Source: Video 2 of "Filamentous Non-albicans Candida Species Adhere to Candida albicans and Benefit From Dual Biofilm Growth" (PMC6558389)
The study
The authors grow Candida albicans and other Candida species, singly or in pairs, in a flow chamber modelling the shear of saliva in the mouth, and measure cell attachment, detachment and biofilm growth.

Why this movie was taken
It is one of three single-species recordings, here C. dubliniensis (strain Wü284), unlabelled, in Spider medium at 37°C. Cells are seeded under flow (3.3 ml/min, 0.8 dynes/cm²) for 1 h, then cell-free medium is circulated. Single dark-field view: material that scatters light looks bright, empty areas look dark; there is no fluorescent marker. Images were taken every 2 min during seeding and every 15 min afterwards, so playback may not be even in time. The printed clock runs from 0.00 to 13.00 h. The red bar is a scale bar; its length is not stated for the movie (50 µm in the matching figure).

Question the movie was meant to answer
How do cells of this species attach, detach, change shape and cover the surface over time under flow?

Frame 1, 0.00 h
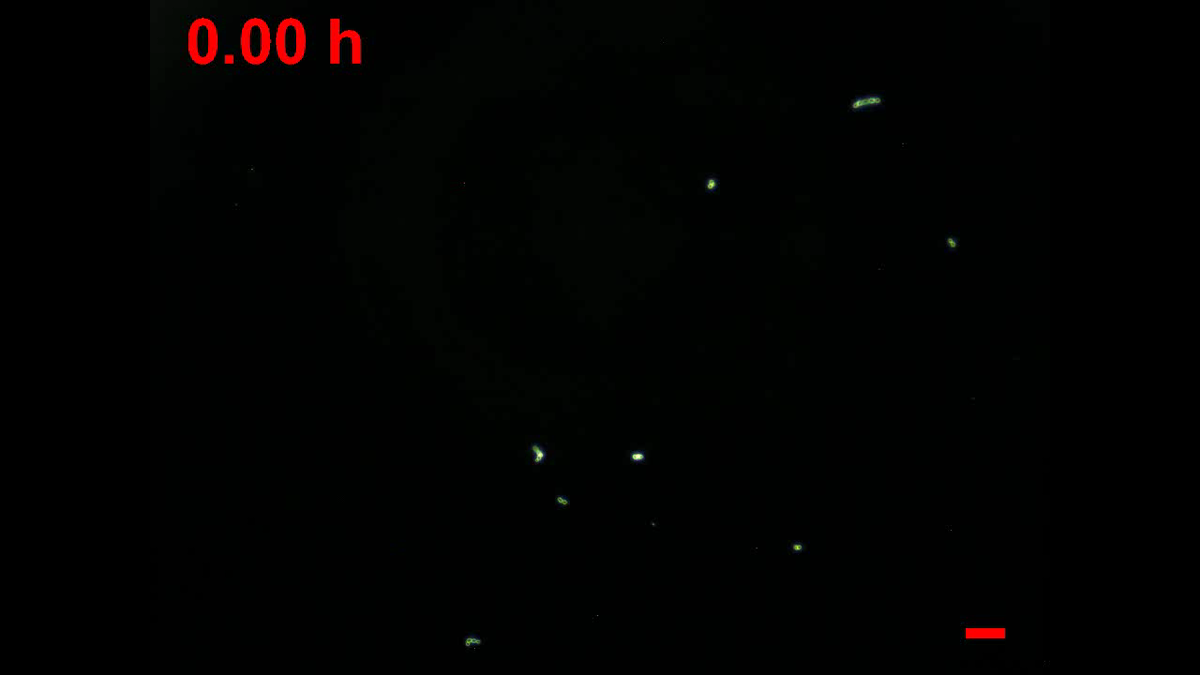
Candida dubliniensis is a close relative of C. albicans that can grow as budding yeast or as filaments: pseudohyphae, or true hyphae that extend from a germ tube. A cell carried by the flow stays on the surface only if its wall, with its mannoproteins and adhesins, binds strongly enough to resist the drag. In related work, warmth and Spider medium favour filamentation, which switches on hypha-associated adhesins, but C. dubliniensis lacks the major C. albicans hyphal adhesin Als3 and often filaments less readily. The experiment tests this balance: for 1 h, shear both delivers cells and pulls at them; after that, coverage depends mainly on growth of the attached cells against their loss.

At 0.00 h the surface is essentially uncolonised. Only about eight bright scatterers lie far apart, with no clusters or biofilm; the faint broad rings are background light. Most are compact, as expected of yeast cells, budding pairs or small groups. One is clearly elongated, roughly two-thirds of the scale bar, and could be a short chain of yeast, a cell that has already begun to filament, or a cell smeared by movement. A single frame cannot show which cells are attached and which are drifting past.

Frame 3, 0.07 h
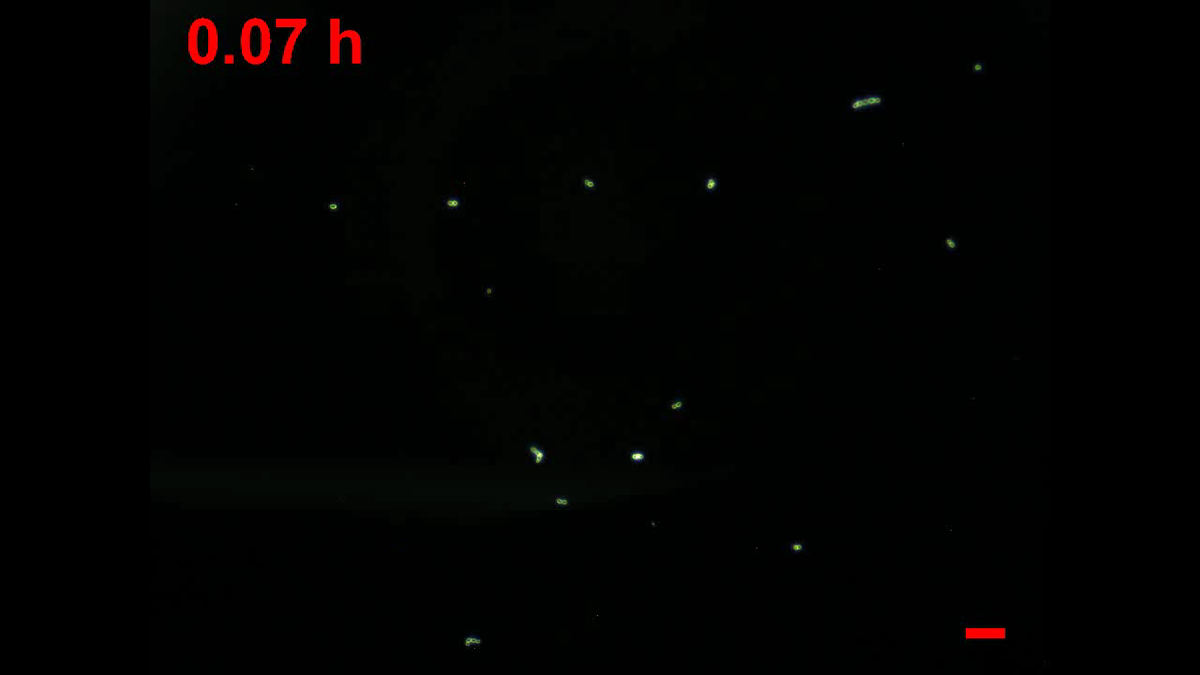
Flow is now seeding the surface: cells are arriving and holding on, with no visible losses. All eight original scatterers keep their places over about 4 min of shear, so they are attached. This also rules out motion smear for the elongated one, which remains a short chain or an already filamenting cell.

Six compact newcomers bring the total to about fourteen. Three had arrived by 0.03 h and are still held at 0.07 h; the other three are too recent to judge. They settled well apart on bare surface, and 4 min is too short for yeast to divide, so this is capture from the flow rather than growth. The long blurred streaks are probably suspended cells or clumps carried past above the surface, marking the flow axis.

Attachment this quick probably relies on wall mannoproteins and adhesins already present on the yeast, as there has been little time to make hypha-associated ones. No germ tube growth is visible yet.

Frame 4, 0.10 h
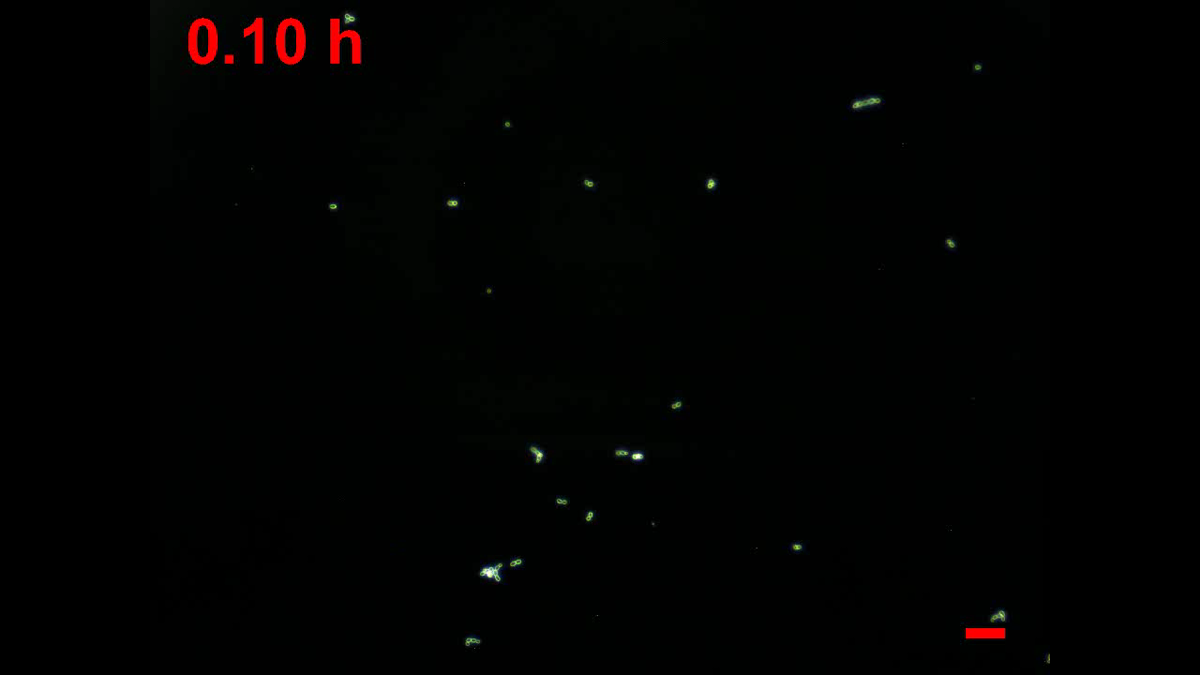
Seeding speeds up over these 2 min: cells are still being captured from the flow and none is visibly lost. All fourteen earlier scatterers keep their places, including the three latest arrivals, whose hold could not be judged before. Seven newcomers, plus perhaps one at the field edge, bring the total to about 21 or 22. The streak is gone, as expected of something carried past.

Many units are joined ovals, probably yeast mothers with buds that have not separated, and others are small groups. The largest newcomer holds at least half a dozen cells, some apparently stacked. Division cannot build that in 2 min, so it most likely arrived as a preformed clump, although cells could have gathered there in quick succession. Surface cell number can therefore jump with a single capture.

Two newcomers sit close to other cells, perhaps through local slowing of flow or cell-cell adhesion, but chance also fits so few events. No attached cell has visibly grown a germ tube.

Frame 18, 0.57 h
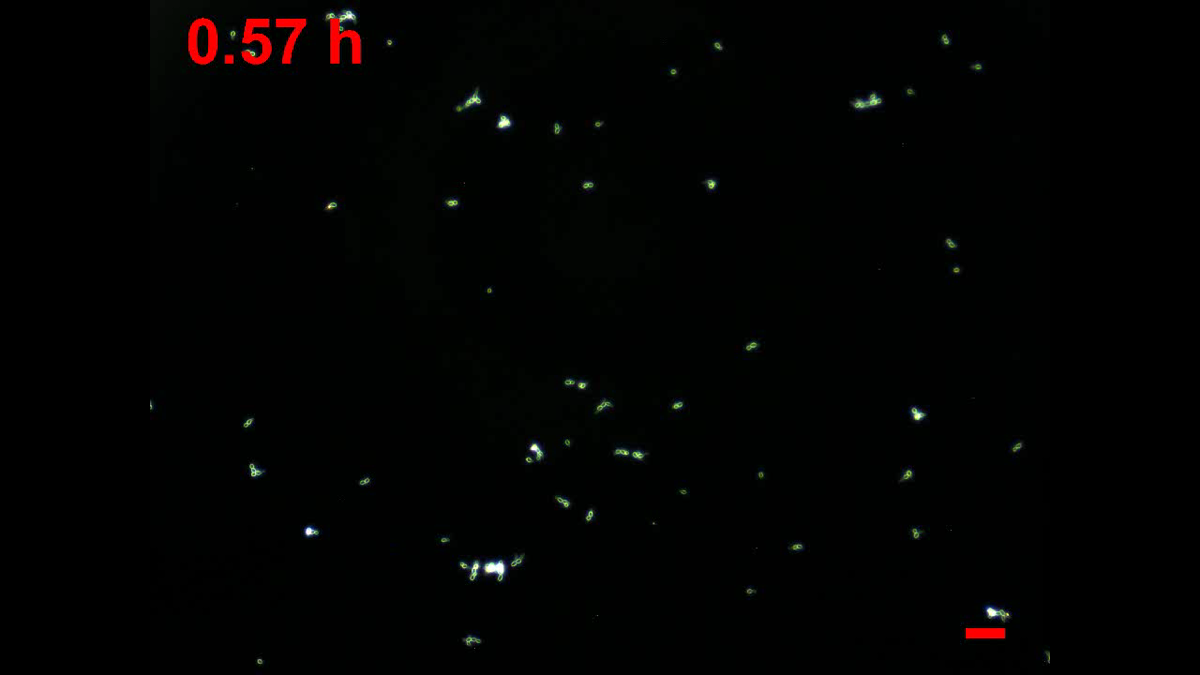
Seeding still dominates: the surface has gone from about 21 occupied sites to about 50 in 28 min, with no clear loss. The burst at 0.10 h was not sustained. Capture averages about one site per minute and is faster before roughly 0.27 h than after, although most of the surface is still bare. Space is therefore not limiting; fewer suspended cells, or chance, could explain the slowing.

Cells also collect on or beside attached ones. The large clump and its neighbours thicken abruptly before 0.27 h, too fast for division, so capture is likelier, perhaps helped by cell-cell adhesion or local shelter from shear. One lone cell is now hidden by a clump, so its fate is unclear.

A few attached pairs have pivoted in place, suggesting they are held by only part of the wall. Several cells now carry short projections, probably the first buds or germ tubes, but too short to tell which; others look unchanged.

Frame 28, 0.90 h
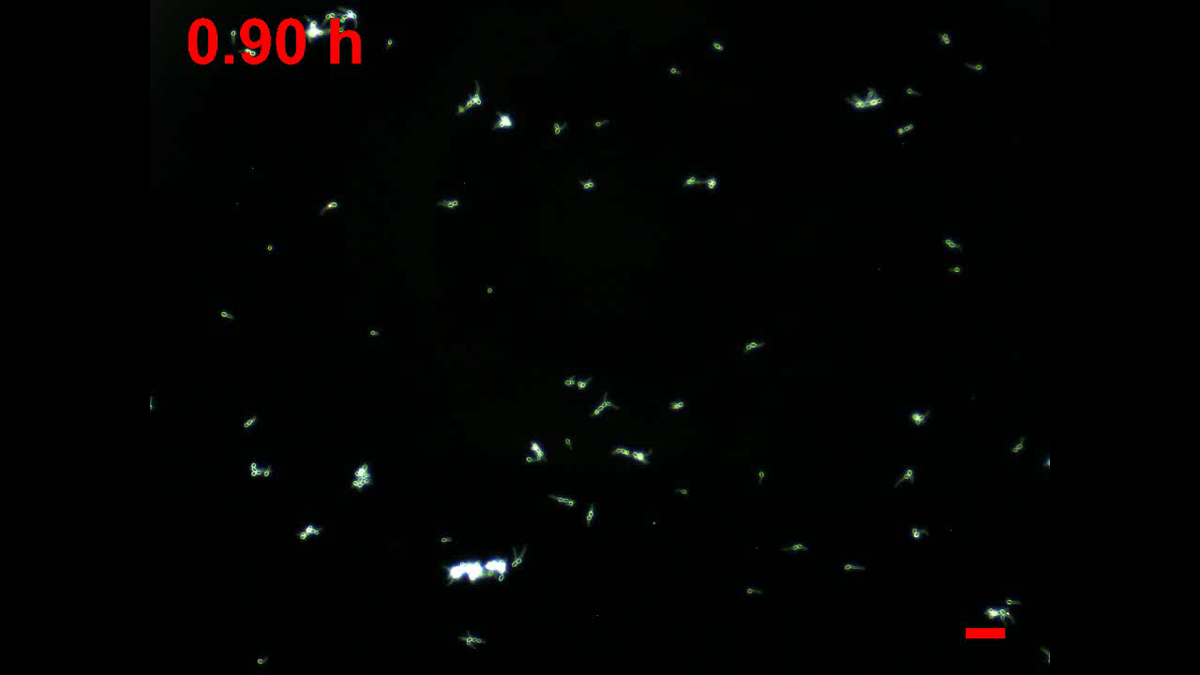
Attached cells are now filamenting while seeding continues more slowly. Many of the short projections seen earlier have lengthened over 20 min into thin processes, some about one to two cell lengths. They are narrow, with no obvious waist, so germ tubes fit better than buds, although septa cannot be resolved. A few cells remain round. In *C. albicans*, warmth and nutrient cues act through cAMP-PKA and Efg1 to focus growth at one tip; a similar program probably operates here. This early response weakens my expectation of reluctant filamentation. Tubes point in several directions, so shear does not simply align them. Some recent arrivals already have projections, suggesting that filamentation also began in suspension.

Roughly ten new sites appear, about one every 2 min, with no clear loss. Much of the added mass lands on or beside attached cells: one pair becomes a cluster by 0.80 h, and the large clump expands abruptly after 0.83 h. Both changes are too fast for division, so captured cells or preformed clumps are likelier.

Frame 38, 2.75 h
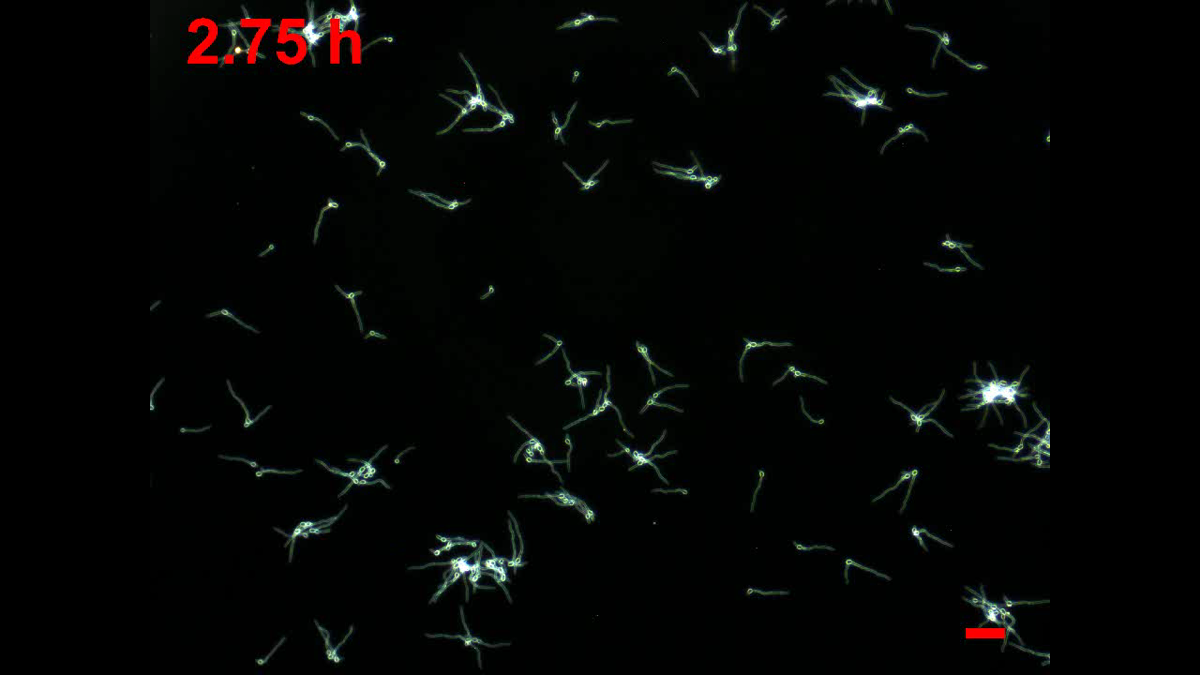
Tip growth now drives colonisation, as capture ends and attached cells become filaments. Most germ tubes extend steadily to about one scale-bar length, gaining roughly 0.35-0.4 bar per hour (near 20 µm/h if the bar is 50 µm). They stay narrow and without obvious waists, strengthening the case for hyphae. Growth this even probably reflects steady vesicle delivery to a polarised tip. Some cells add a second tube, and two cells still round at 0.90 h grow short ones, so they responded late rather than not at all.

Capture ends in a burst, not a taper. About five sites are added from 0.90 to 1.25 h; then at least eleven and a large clump appear between 1.25 and 1.50 h, many already with tubes, and only one clear newcomer follows. This falls after the nominal 1 h switch to cell-free medium, so leftover filamenting cells or a brief flow disturbance may explain it.

Attached cells shift in that same interval. The first large clump and several smaller stacks thin, and small pieces appear nearby, suggesting stacked cells grip less firmly than surface-bound ones. One pair held since 0.03 h leaves its place, and a similar pair appears about 0.6 bar away, probably the same cells re-adhering. Between 1.75 and 2.00 h, two end cells vanish with their tubes while their neighbours hold.

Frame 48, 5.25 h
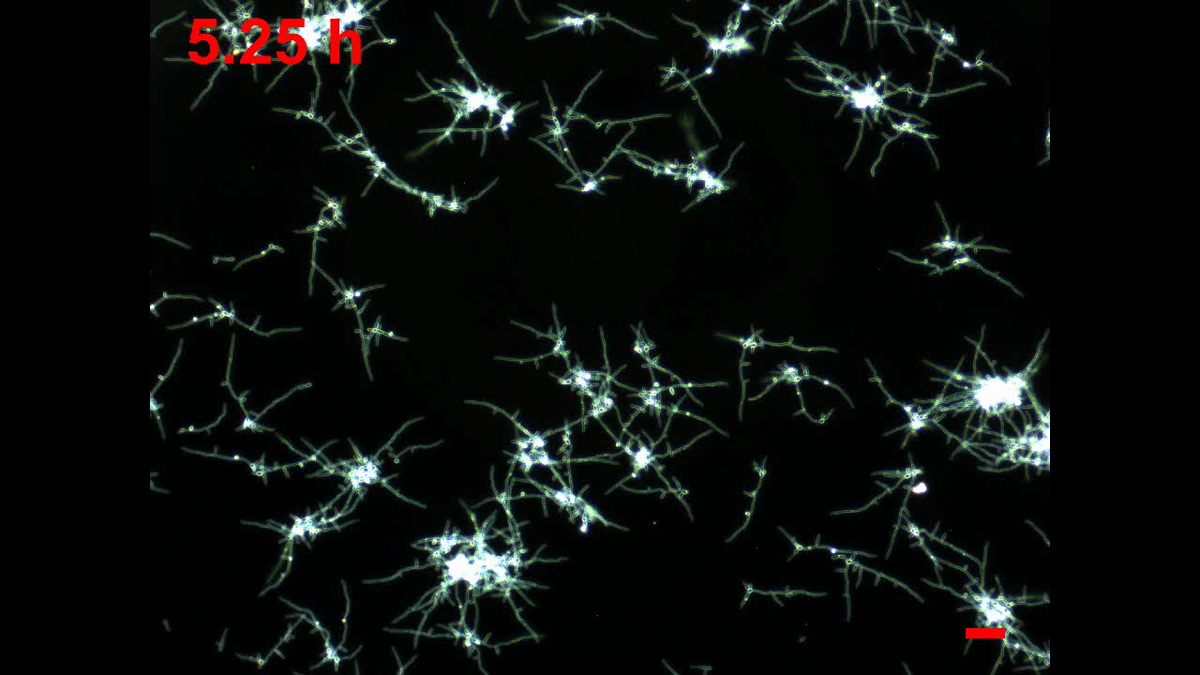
Attached hyphae now multiply their growing tips, so colonisation comes from branching as well as lengthening. Single filaments still gain about 0.4 bar per hour, the same pace as before, and many reach about two bars. Their stems stay mostly smooth until about 3.50 h; by 5.25 h short side projections stud the older parts, and mother cells sprout more processes. In *C. albicans*, subapical compartments resume budding or branching, often near septa, after a delay; the same probably happens here. Some projections are round, possibly lateral yeast buds, though captured cells could look similar.

Neighbouring colonies now touch and overlap into a loose network, while a central patch stays bare. Cluster cores thicken, and a few filaments blur as they rise out of focus into the flow.

Retention is high but interrupted. A small cell that arrived only by 2.75 h is lost between 3.50 and 3.75 h. Between 5.00 and 5.25 h several changes coincide: a lone founder with three processes, its main filament about one bar long, disappears from the central patch; a compact bright mass lands beside a filamenting pair; a floating filament comes down across a neighbouring hypha; and three or four short cells attach elsewhere, after almost no arrivals since 2.75 h. A brief flow disturbance or a pulse of shed material could explain the coincidence. The lost founder shows that filamenting does not guarantee a lasting hold.

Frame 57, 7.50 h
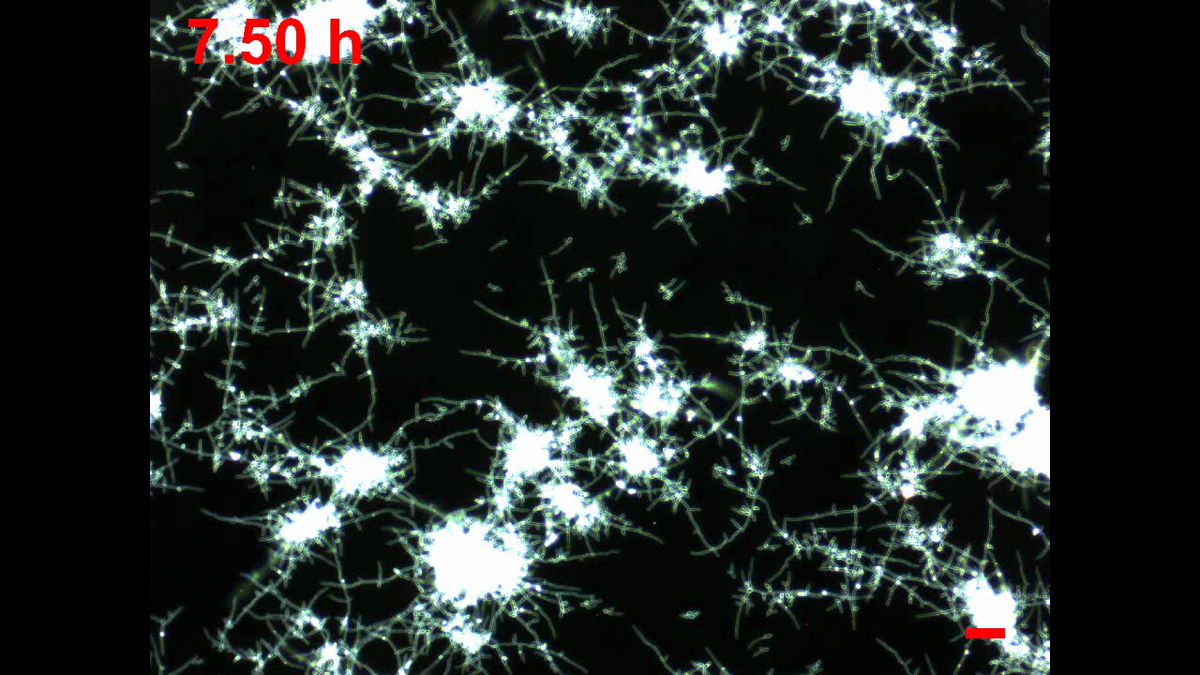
Colonisation now has two fronts: attached colonies thicken by lateral growth, while separate cells reseed bare surface. Hyphal tips still gain roughly half a bar per hour or a little less, but short side cells now crowd their stems and the cluster cores merge into broad masses. Growth from many subapical sites probably explains this better than faster tips. The saturated cores show spread better than they show cell number.

Reseeding comes in pulses. About five isolated short cells or small chains settle across the field by 5.75 h, five more by 6.25 h and at least fourteen by 7.00 h, with none detected in the intervals between. About a dozen now stand in the central bare patch; those from each pulse hold position in later frames, so they are attached, and several lengthen or add cells there. Some arrive as ready-made chains. They are probably daughters shed upstream: in *C. albicans* under similar flow, budded hyphae shed yeast and detached cells found new colonies downstream (PMC5715965), and lateral yeast are thought to be the main dispersed form (PMC6707306). No release is seen here. The pulses could mean intermittent shedding or brief flow disturbances that let cells settle. Many lie roughly parallel, perhaps aligned by shear.

The established colonies stay anchored.

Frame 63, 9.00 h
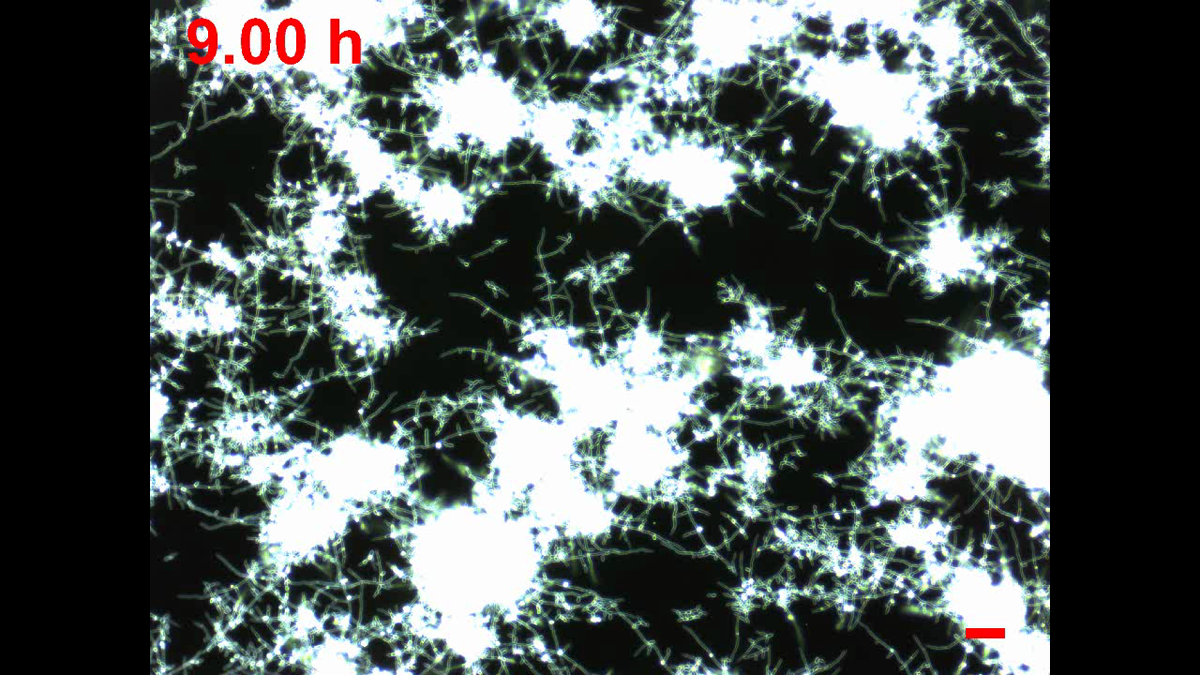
Growth in place now dominates: the attached colonies thicken and fuse into a patchy biofilm. Five separate cores near the centre become almost one mass by 9.00 h, and hyphae between cores disappear beneath short side cells. Exposed tips still gain only about half a bar per hour, so many lateral sites dividing at once, probably with locally retained daughters, explain the filling better than faster extension. Saturation exaggerates the cores' area, but newly crowded stems and closing gaps confirm real growth.

Reseeding slackens after the 7.00 h pulse: only about eight new isolated units settle across the field, most between 8.00 and 8.75 h, while earlier arrivals lengthen or add cells. Attachment can also fail and be regained. Between 7.75 and 8.00 h a small group leaves the bare patch, and a mass of similar size and shape appears nearly two bars away, roughly along the flow axis, wedged between a hyphal tip and two settled groups. It is probably the same group, torn loose and caught again, and it stays there to 9.00 h. Hyphae may thus act as snags that keep shed cells in the biofilm.

A blurred tuft beside the central mass becomes larger and brighter but stays there, probably tethered growth rising into the flow. No large colony visibly detaches, so growth exceeds loss.

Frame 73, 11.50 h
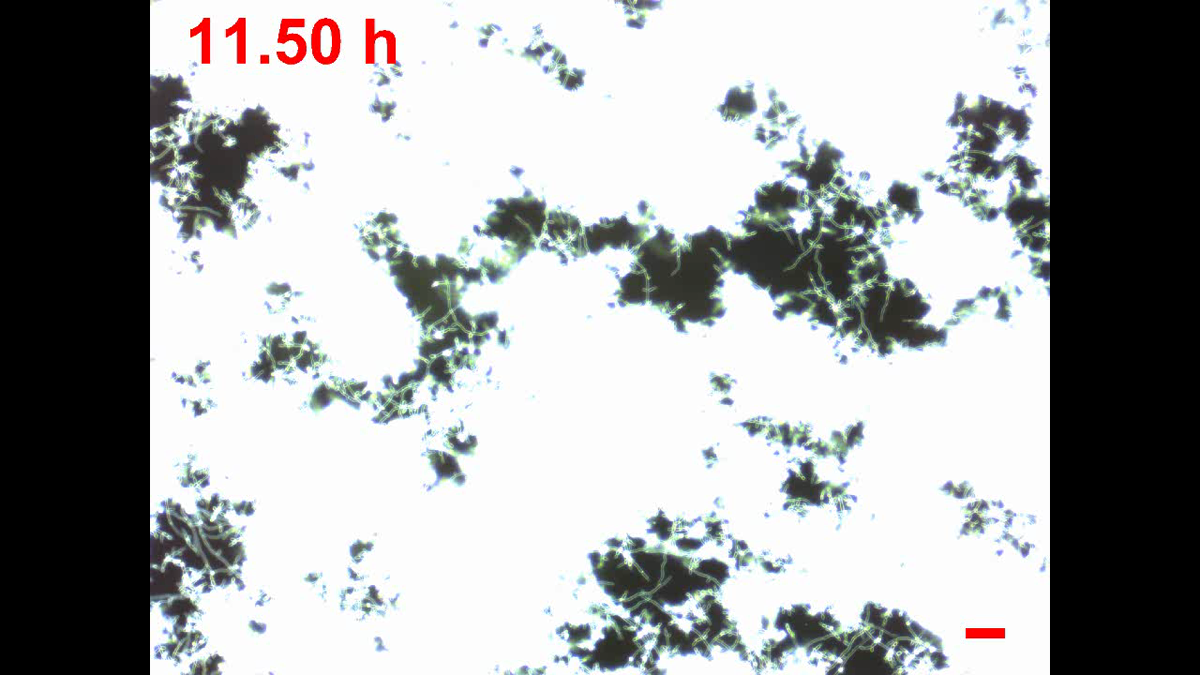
The biofilm now closes into a nearly continuous mat as attached colonies grow into the gaps between them. Bright coverage rises from two-fifths to half of the field, depending on the brightness cut-off, to about 85-90%. It gains close to five points of the field every 15 min until about 10.75 h, then slows to three or four as little open surface remains. Multiplication at many lateral sites probably drives this. Gaps close inward from crowded, short-celled margins and also along hyphae that cross them, where side cells accumulate, while the most hypha-poor parts of the central bare band stay sparsely colonised. Local growth therefore outweighs reseeding.

The rise in coverage overstates surface attachment, because thick biomass scatters enough light to saturate the image and haze the gaps. Blurred margins suggest that some growth also overhangs bare surface. Cells deep in the mat may be running short of oxygen or nutrients, but their activity is hidden.

No cleared area opens, so no full-thickness sloughing is visible; shedding from upper layers could go undetected.

